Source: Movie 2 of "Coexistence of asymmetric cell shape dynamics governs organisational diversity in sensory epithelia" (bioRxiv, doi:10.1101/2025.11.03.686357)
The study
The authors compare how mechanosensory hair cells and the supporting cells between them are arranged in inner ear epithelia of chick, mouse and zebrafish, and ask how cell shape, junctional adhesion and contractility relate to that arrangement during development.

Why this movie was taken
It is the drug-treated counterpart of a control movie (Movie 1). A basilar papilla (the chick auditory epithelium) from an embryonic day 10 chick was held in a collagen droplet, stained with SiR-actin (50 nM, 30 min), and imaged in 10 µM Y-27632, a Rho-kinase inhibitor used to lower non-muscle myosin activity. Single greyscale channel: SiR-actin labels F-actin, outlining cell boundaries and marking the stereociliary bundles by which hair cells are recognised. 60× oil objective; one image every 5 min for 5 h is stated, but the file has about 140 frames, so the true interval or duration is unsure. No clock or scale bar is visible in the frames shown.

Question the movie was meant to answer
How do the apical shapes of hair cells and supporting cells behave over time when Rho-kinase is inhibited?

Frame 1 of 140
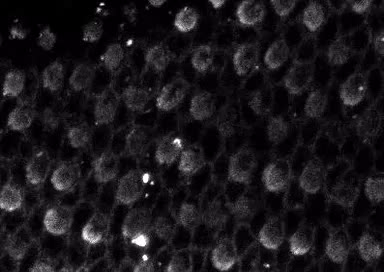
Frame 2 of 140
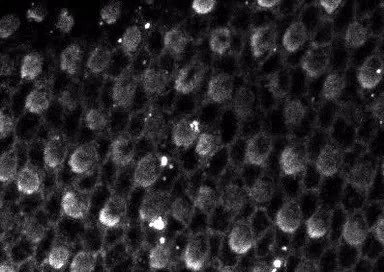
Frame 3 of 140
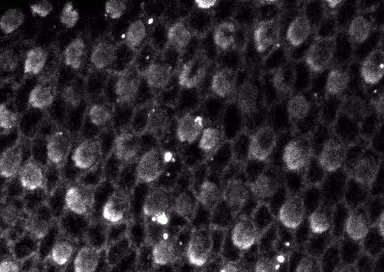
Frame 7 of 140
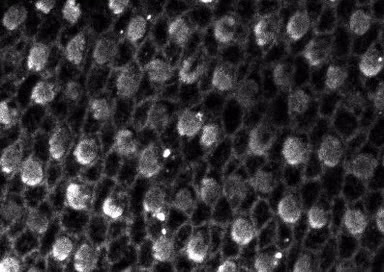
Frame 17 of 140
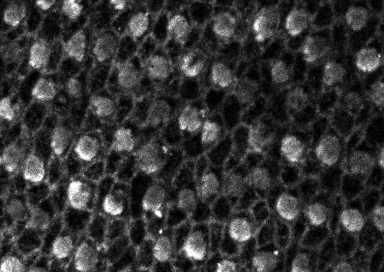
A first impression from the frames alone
The side bearing the early F-actin crescent may predict where the later notch or prongs form. Early on, many hair cells carry a bright F-actin crescent on the lower side of the cap. Later the crescents even out, and several bundles instead show a spur, paired prongs or a notch along that lower side. Examples are the dim far-left cell with two bright prongs, the cell with a lower-left spur, and several upper-right bundles that open downward at frames 136-140. There are exceptions that open sideways or upward. The kinocilium is known to sit beside the tallest stereocilia, so the crescent could mark the future tall edge and the notch the kinocilium site. If so, planar polarity would keep being elaborated in actin while Rho-kinase is inhibited. Tilt of the apices could bias both features.

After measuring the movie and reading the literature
Hair bundle notches share one direction under Rho-kinase inhibition
In one movie of a chick hearing epithelium in a Rho-kinase inhibitor, 28 of 40 sensory hair cells examined had a measurable actin notch, mostly facing the same way and on the side that was bright at the start, but a cell's own bright side predicted its notch no better than the direction all the cells share.

The first reader proposed that the bright actin crescent on a hair cell early in the movie predicts where a notch or prongs later form. Across the tissue the two do lie on the same side. In the single cell, prediction is not shown.

I tracked the hair cells and scored late notches on randomly ordered, randomly rotated crops. In tissue coordinates 28 notches, from 40 crops, point to the lower left (R=0.85). The early crescents point the same way (R=0.76), on the same half of the cell in 26 of 28. A second randomised set from the middle of the movie gave 26 notches in 39 cells with R=0.81, and 19 of 20 cells scored twice agree. An automatic measure on all 39 cells is weaker: 20 near this axis at the start with no significant clustering, 26 in the middle, 23 at the end (p=0.054). Two cruder detectors gave weaker axes still. The claim therefore covers cells with a scorable notch, about two thirds.

Because cells share an axis, any two features on it will agree. Shuffling notches between cells leaves little: p=0.07 with the main measure, 0.003 with another, 0.007-0.13 over 18 more. The excess lies in 17 cells that already had some notch signal early. In the 11 emergent cells p=0.23, and the other cells' mean axis predicts a notch slightly better (24 deg) than the cell's own crescent (30 deg).

The likely biology is ordinary: the kinocilium sits in an actin-free gap on the tall side of the bundle, as known work describes. That identity is untested here. Whether notches are built or revealed is open. They deepen in one sector only and are scorable when outlines are strongest, and at equal outline-to-bundle ratio they are weaker early than late (0.07, 0.26). Yet over half the cells already dip near the final angle at the start and outlines fade late, as a focal rise would give. Tilt could give the common crescent.

The control movie shows cortical rings and cannot test the drug. Untreated fixed papillae show off-centre actin and dented caps. The paper uses this movie for circularity, plots shape under drug in Figs 4, 5 and S5, and leaves planar polarity to the future.

What remains is modest: in one papilla, bundle polarity is visible, and may be sharpening, in a Rho-kinase inhibitor.

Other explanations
(1) Polarity already present and revealed by a focal rise into the bundle (about 35%; may coexist). For: mesh/hair-cell signal falls from 0.59 (frames 68-75) to 0.33 (132-139) while notches deepen; 54% of cells dip deepest within 40 deg of the final angle already at frames 4-15, chance about 25%; sharpness rises early. Against: at equal ratio (0.41, frames 4-11 and 116-123) contrast is 0.07 against 0.26, and 26/39 cells already have scorable notches at frames 60-76, when the mesh is strongest. The ratio is a proxy; bleaching and drug also change it.
(2) Tilt gives the common crescent direction (about 35% for the crescent, under 10% for the notch). For: the crescent axis is alike in left, middle and right thirds (-147, -166, -147 deg), as tilt or polarity would both give; not separable here. Against for notches: a narrow slit between two prongs is not a shading gradient.
(3) Drug or light damage (about 10%). For: the 12 h Y-27632 papilla in Fig. 5D has few, distorted bundles, and Fig. S5 shows hair-cell shapes spreading to higher shape index under the drug. Against: random damage would not be co-directional, and untreated 12 h cultures also have dented bundles.
(4) A cell's own crescent sets its notch position beyond the shared axis: not supported, about 10%.

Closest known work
Nearest opened: PMC7535933, live imaging of centrioles in mouse utricle hair cells; the kinocilium base moves from centre to edge, and the staircase is then built beside it; it cites Cotanche & Corwin 1991 and Tilney 1992 for chick basilar papilla. Same: an eccentric kinocilium site defines the bundle axis, live. Differs: centriole marker, mouse, no Rho-kinase inhibitor, no actin notch.
PMC13072209 (opened): fixed mouse cochlea, actin-free fonticulus and a transient dark crescent on the kinocilium side. Same: an actin gap marks that side. Differs: fixed, mouse, crescent is dark.
PMC4400594 (opened): Cdc42 loss misplaces bundles and kinocilia in mouse cochlea. Differs: gene loss, no Rho-kinase inhibitor found.
PMC8558554 (opened): planar polarity review; lists PTK7/myosin II work in cochlea.
Left as new: only that co-directional notches can be followed live with SiR-actin and deepen during Y-27632 in chick basilar papilla. No such report found (limited open-access search).

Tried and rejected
Convex-hull notch finder: notch axis R only 0.06-0.25, because it often took the dim side opposite the crescent as a notch. Black-hat finder: R 0.33-0.47 at most thresholds, missed open notches clear by eye, and its median contrast did not rise early to late (0.175 to 0.160). Both went against a strong axis and were replaced by randomised-rotation scoring and a two-flank dip measure that agrees with it (median difference 8-10 deg late). Contrast at the exact late angle did not change by frames 60-67 (p=0.72). First control segmentation was off-centre, redone. The single scorer had seen unrotated cells before, so scoring is not fully naive.

